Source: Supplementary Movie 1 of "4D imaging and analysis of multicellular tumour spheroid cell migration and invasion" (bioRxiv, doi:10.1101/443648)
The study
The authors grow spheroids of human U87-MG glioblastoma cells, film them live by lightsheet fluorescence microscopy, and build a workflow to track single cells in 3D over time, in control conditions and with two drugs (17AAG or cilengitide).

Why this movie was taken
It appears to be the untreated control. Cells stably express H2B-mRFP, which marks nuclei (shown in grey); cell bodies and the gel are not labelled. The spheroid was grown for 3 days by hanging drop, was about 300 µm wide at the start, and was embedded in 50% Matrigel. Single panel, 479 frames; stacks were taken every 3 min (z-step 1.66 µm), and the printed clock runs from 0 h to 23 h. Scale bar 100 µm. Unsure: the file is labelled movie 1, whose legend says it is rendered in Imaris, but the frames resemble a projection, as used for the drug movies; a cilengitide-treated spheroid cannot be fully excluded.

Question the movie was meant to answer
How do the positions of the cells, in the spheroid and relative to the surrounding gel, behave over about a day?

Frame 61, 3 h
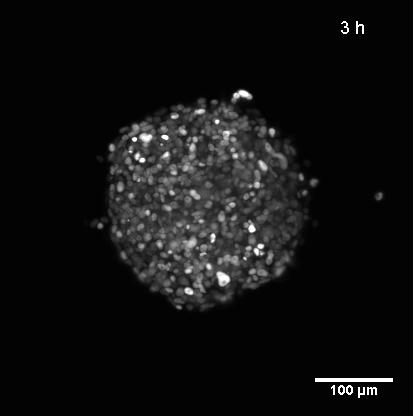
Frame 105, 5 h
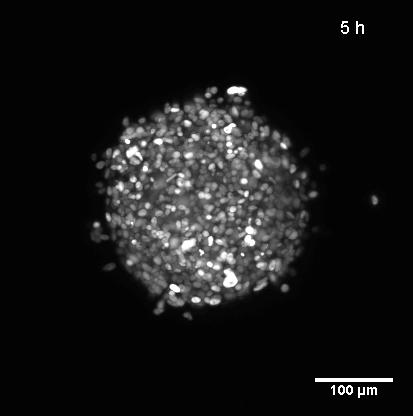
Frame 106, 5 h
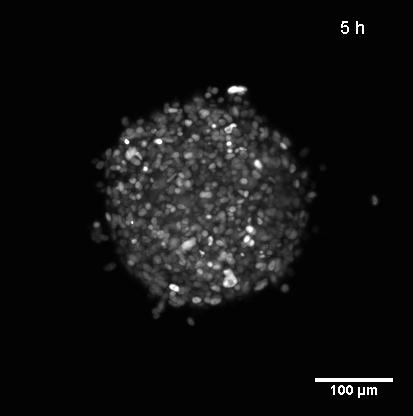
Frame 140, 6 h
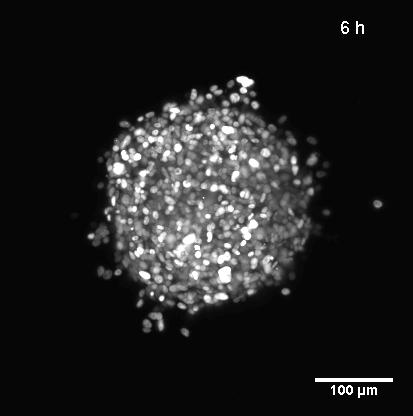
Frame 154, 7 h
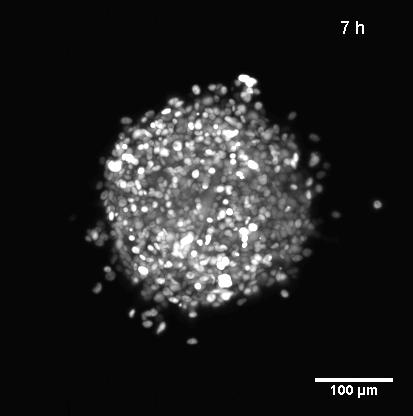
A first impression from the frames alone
The lone cell travels almost straight toward the spheroid in steps. Seen: net inward movement of about 40 µm by 17 h, in three inward phases (roughly 1-5 h, 10-11.5 h and 15-17 h) separated by holds and a small reversal. It also makes a sideways excursion of about 10-15 µm that largely cancels. It then nearly stops as the fringe arrives. Rim cells move the opposite way over the same hours. Inference: it may be drawn by soluble spheroid signals, by aligned matrix under traction, or by cells pulling the gel between them. A chance walk of a single cell remains possible.

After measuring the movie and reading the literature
Lone tumour cell drifts inward; gel may too
One isolated glioblastoma cell moved about 45 µm toward a tumour spheroid over 17 h, and 14 of 16 faint non-nuclear specks in the gel of two movies also moved inward, so part of its trip may be a ride on gel drawn in by the spheroid, while real attraction cannot be judged from one cell.

What could not be tested comes first. There is one lone cell in one movie, no beads, no depth, and no contractility block. The non-invading 17AAG movie has no specks far enough out to act as a control (0 beyond 185 µm). So neither attraction nor its cause can be shown here.

What is seen. While U87 glioblastoma cells leave the spheroid, one isolated cell on the right comes 45 µm closer to the centre between frames 15 and 353. It does so in steps of 22, 13 and 13 µm, with a 6 µm reversal and holds between, and a sideways excursion that cancels. The first reader's description holds, apart from 'almost straight': net over path is 0.5 to 0.64. The frames are registered on the sample, and tracker and drift errors do not explain it.

The reader asked whether the gel moves in too. At high gain, faint specks about half as wide as a nucleus are visible. Without any brightness filter, 3 of 3 in this movie and 11 of 13 in the cilengitide movie move inward, from several sides. One was still and one moved out by 3 µm. My first count, 13 of 13, had dropped the faintest tracks. At a lower threshold most tracks are still; many appear at once near frame 265 and look like display pattern, but this is not proven.

How the cell compares. In its third step the nearest speck, 124 µm away on average, moved in 21.5 µm and the cell 12.7 µm. In the second step the speck moved 1.4 µm and the cell 13.2 µm. Later the speck moved 8.9 µm while the cell stayed. No speck covers the first and largest step. My reading, inferred, is that the cell crawled in steps one and two and may have been carried in step three.

Attraction remains open. The paper's diffusion coefficient gives a chance spread of 29 µm, making 45 µm 1.6 standard deviations; the cell's own velocities give 20 µm, which would favour a bias. One cell cannot settle it.

The paper mentions cells left in the gel, drops the outermost spots and plots radial speeds, but none of its ten figures shows this cell or gel motion. Inward matrix pull by U87 spheroids is already published with beads in collagen (PMC7192581), and for another glioblastoma line in PMC11069407. What is left is modest: Matrigel, cilengitide present, and a caution that radial speeds in the spheroid's frame may include gel motion.

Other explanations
1. Directed attraction of the cell (soluble, or aligned/tense matrix): expected sd of net radial motion from the cell's own velocity is 20 µm against 45 µm observed, which favours a bias, but n = 1, the estimate is rough and part may be passive. With the paper's D (0.0068 µm²/s) the sd is 29 µm, so 45 µm is 1.6 sd. About 22%.
2. Random walk with no gel effect on the cell: possible if the specks lie at other depths or the uneven gel flow misses the cell. About 12%.
3. Entirely passive transport: against it, frames 201-241, the sideways excursion, and nuclear turning. About 8%.
4. Drift or tracker error: against it, specks converging from several sides and a continuous kymograph. About 3%.

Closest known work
Nearest: PMC7192581 (opened): U87 and A172 spheroids in collagen with beads; inward, roughly radial matrix displacement growing with time, never outward. Same: cell line, geometry, sign. Differs: collagen I, real beads, no lone cell, no αv inhibitor. 
PMC11069407 (opened, passages): GL261 glioblastoma spheroids in collagen; far matrix contracts inward before migration, even with an expanding spheroid. Differs: collagen, mouse line. 
PMC9424768 (opened, passages): airway smooth muscle cells on Matrigel plus collagen migrate directionally by traction. Differs: cell type, surface culture. 
PMC4896628, PMC3316584: not opened (search openings). 
Left as new: Matrigel instead of collagen, and inward specks with cilengitide present.

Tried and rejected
Re-tracking specks to the end jumped onto nuclei in some tracks (peak 15-100); those rates were not used, except for the bright cilengitide speck, visible by eye in checks. Tracks near the rim in the main movie (starting 150-174 µm) moved outward by 5.6, 7.0 and 13.3 µm; they are probably dim cells or glow of the fringe and were excluded by radius, which is a judgement. In the 17AAG movie, all 7 tracks (threshold 0.6) lie at 148-169 µm: 5 within 3 µm of still, 1 at -10.7, 1 at +4.3 µm. Threshold 0.35 was rejected as unreliable (printout cut off, counts complete for main and cilengitide only). One script stopped late, remaining numbers from a check. The search covers open papers only.

